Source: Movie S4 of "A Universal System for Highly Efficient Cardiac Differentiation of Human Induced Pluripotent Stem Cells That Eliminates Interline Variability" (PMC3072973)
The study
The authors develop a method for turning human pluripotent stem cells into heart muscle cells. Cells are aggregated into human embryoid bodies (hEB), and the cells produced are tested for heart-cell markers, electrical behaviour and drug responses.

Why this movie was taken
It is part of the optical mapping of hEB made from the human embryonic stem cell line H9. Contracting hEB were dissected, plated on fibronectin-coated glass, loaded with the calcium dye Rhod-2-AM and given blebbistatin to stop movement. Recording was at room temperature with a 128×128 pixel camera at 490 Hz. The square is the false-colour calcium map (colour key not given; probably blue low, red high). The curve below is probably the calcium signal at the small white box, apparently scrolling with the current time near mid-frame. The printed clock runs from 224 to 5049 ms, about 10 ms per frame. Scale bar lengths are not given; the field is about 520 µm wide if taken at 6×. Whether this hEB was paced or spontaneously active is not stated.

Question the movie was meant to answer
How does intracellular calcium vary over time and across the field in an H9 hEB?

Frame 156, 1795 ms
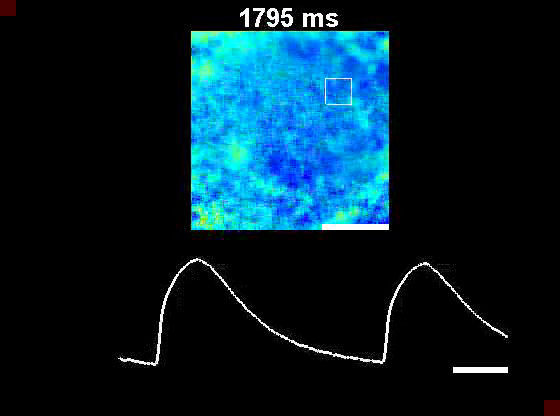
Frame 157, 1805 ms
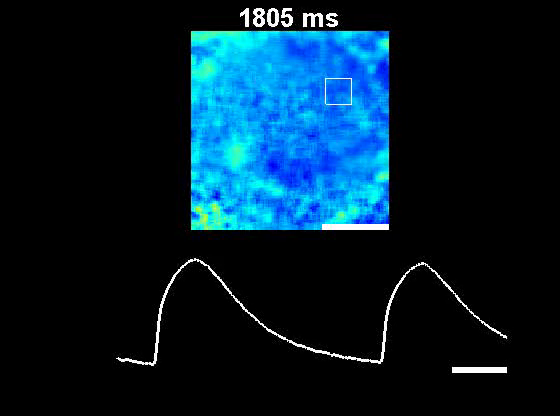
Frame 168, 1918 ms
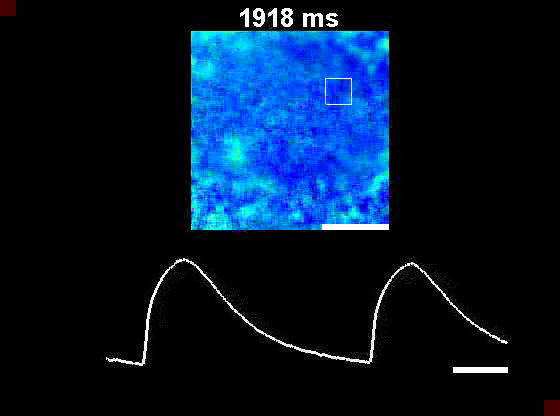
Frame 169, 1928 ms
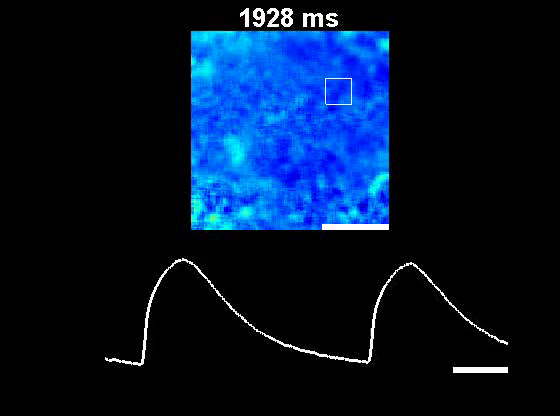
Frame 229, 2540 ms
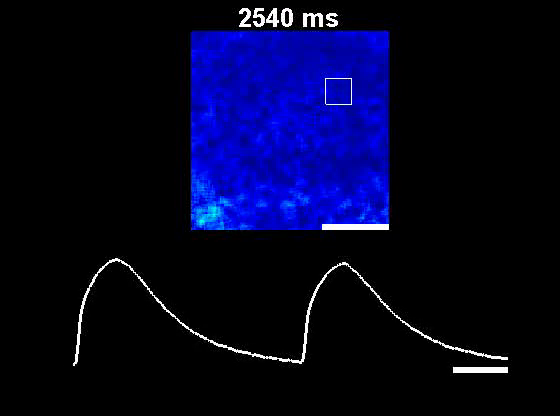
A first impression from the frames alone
Recovery splits into narrow alternating bands, while activation is smooth. Seen: during decay (1316-1591 ms and again 3386-3805 ms) neighbouring narrow bands are alternately high and low, in nearly the same places in both beats. The upstrokes at 571-622 and 2652-2693 ms are much smoother. Established: coupling synchronises excitation, while calcium removal depends more on each cell's own pumps and exchangers. Inference: the bands may be individual bundles or cell groups with different calcium removal. An important alternative is residual contraction despite blebbistatin. Movement across bright edges gives fixed, elongated, paired high and low bands that appear late in the beat, so some of the 'slow recovery' could be mechanical.

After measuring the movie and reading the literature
Calcium signal falls unevenly in heart-cell cluster
In one recording of one lab-grown cluster of human heart cells, the calcium signal spreads as an orderly wave but falls at different times in neighbouring bands and patches, in nearly the same places on both complete beats; whether the cause is calcium itself, slight movement or the dye cannot be settled from this movie.

The cause cannot be decided from this movie. Raw-frame tracking, a second wavelength and voltage from the same field are missing, and the motion test I could run does not discriminate where the bands lie. What is secure is the pattern itself, in one recording of one cluster over two complete decays.

Calcium rises as a wave from lower right to upper left, crossing the field in about 60 ms. As it falls, bands and patches stay high beside others already low. Of 59 fine-scale sites on beat 1, 53 keep their sign on beat 2 and 33 keep at least half their size, against 19% by chance; on the right side it is 29 and 21 of 30. Down the right edge, half-recovery runs from about 730 to 930, 810 and 970 ms on both beats (profile r 0.93), while activation differs by about 10 ms. Subtracting activation leaves the pattern intact (r 0.745).

The first reader's 'smooth activation' is true of timing only: 5 ms of fine spread against 36 ms. The upstroke has its own faint repeatable texture (75 of 81 sites) and similar colour contrast. The pattern is also not regularly alternating.

Display scaling is unlikely, because the pattern almost vanishes at rest and peak. A one-directional shift of the whole tissue is rejected over the main field by comparison with simulated motion. Contraction in locally varying directions is not, and on the right side even near-rigid motion is marginal. The corner streak runs near a dark line in the phase image, and the pattern weakly inverts during the upstroke; both fit motion, though not only motion. Organelle-trapped dye and blurred light also remain.

I lean towards local differences in calcium-signal duration, at about 50%. 'Each cell's pumps and exchangers' is untested, and the weak link between early delay and late decay speaks against a single removal rate. The voltage movie has a weaker late pattern, but in another preparation.

The paper does not plot calcium recovery across a field; it plots action potential duration. Movie S4, labelled H9, matches by eye the Fig 8B map labelled CBiPSC6.2, so the cell line is uncertain. The repeated 2087 ms interval fits 0.5 Hz pacing.

Unequal calcium decay in neighbouring heart cells is known in mouse hearts, and regional action potential differences in related clusters. What remains is a tidy new example of a known kind, of modest interest.

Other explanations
1. Residual contraction or focus change across edges (about 0.25). For: simulated motion with locally varying direction fits the autocorrelation everywhere, and the right side cannot exclude even near-rigid motion; the corner streak lies near and roughly parallel to a dark line in the Fig 8B phase image, with a fast spot near its apex (by eye); the recovery pattern is inverted weakly during the upstroke (r -0.2 to -0.3), as lagging motion would give, though slow cells would too. Against: one-directional motion over the main field rejected; one-signed patch; 30 µM blebbistatin, contraction absent by eye. Bands staying put does not argue against it, since edge artefacts also stay put.
2. Dye and optics (about 0.2): Rhod-2 in organelles, non-linear response, out-of-focus light, scattered light over non-muscle cells. Against: no link to the noise map, a weak proxy. Not excluded.
3. Display, normalisation or compression (about 0.05). Wrong per-pixel limits would mark rest and peak, where beat-to-beat r is about 0.05-0.35, not mid-decay, where it is 0.78. The noisy bottom-left strip may be affected.
4. Activation order as the cause of the bands: rejected (about 10 ms activation, 100-200 ms recovery; duration maps with activation subtracted still repeat, r 0.745). It does add to the field-wide gradient (r 0.37).

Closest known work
Nearest, opened: PMC4290493 (Hammer 2015): adjacent myocytes in blebbistatin-treated mouse hearts differ in amplitude and kinetics of calcium, decay constants by 30-60% of the index cell. Same: neighbouring coupled cells, same beat, different decay. Different: adult mouse, confocal, resolved cells.
Opened: PMC4700458 (Zhu 2016): action potential duration varies within hESC cardiac clusters, similar over about 100 µm, distinct at larger scale. Same preparation type; voltage, coarser.
Opened: PMC7264405 (Kappadan 2020): motion artefacts in optical mapping and their removal by tracking plus ratiometry.
Title and abstract only: PMC12259345, model of coupling masking cell variability.
Left as new: only the example, narrow repeatable bands in the calcium-signal recovery of one human stem-cell cluster. Searches cover titles and abstracts only.

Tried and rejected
My first dipole test used surrogates that were too fine-grained and left out the low strip; it was replaced by one with matched scales, simulated motion as positive control, and the right side including the strip. It weakened my case against motion. First boxes in the upper corner gave no contrast because the streak is diagonal. Time-course fits inconclusive. Registration first failed on a library argument, then rewritten with a control; shifts of the left patch were noisy (up to 1.3 px) and early right-side shifts reached 0.5 px at 458 ms, so neither is used. Movies S1 and S2, plain films of beating hEB, were not opened. The phase image could not be registered numerically.

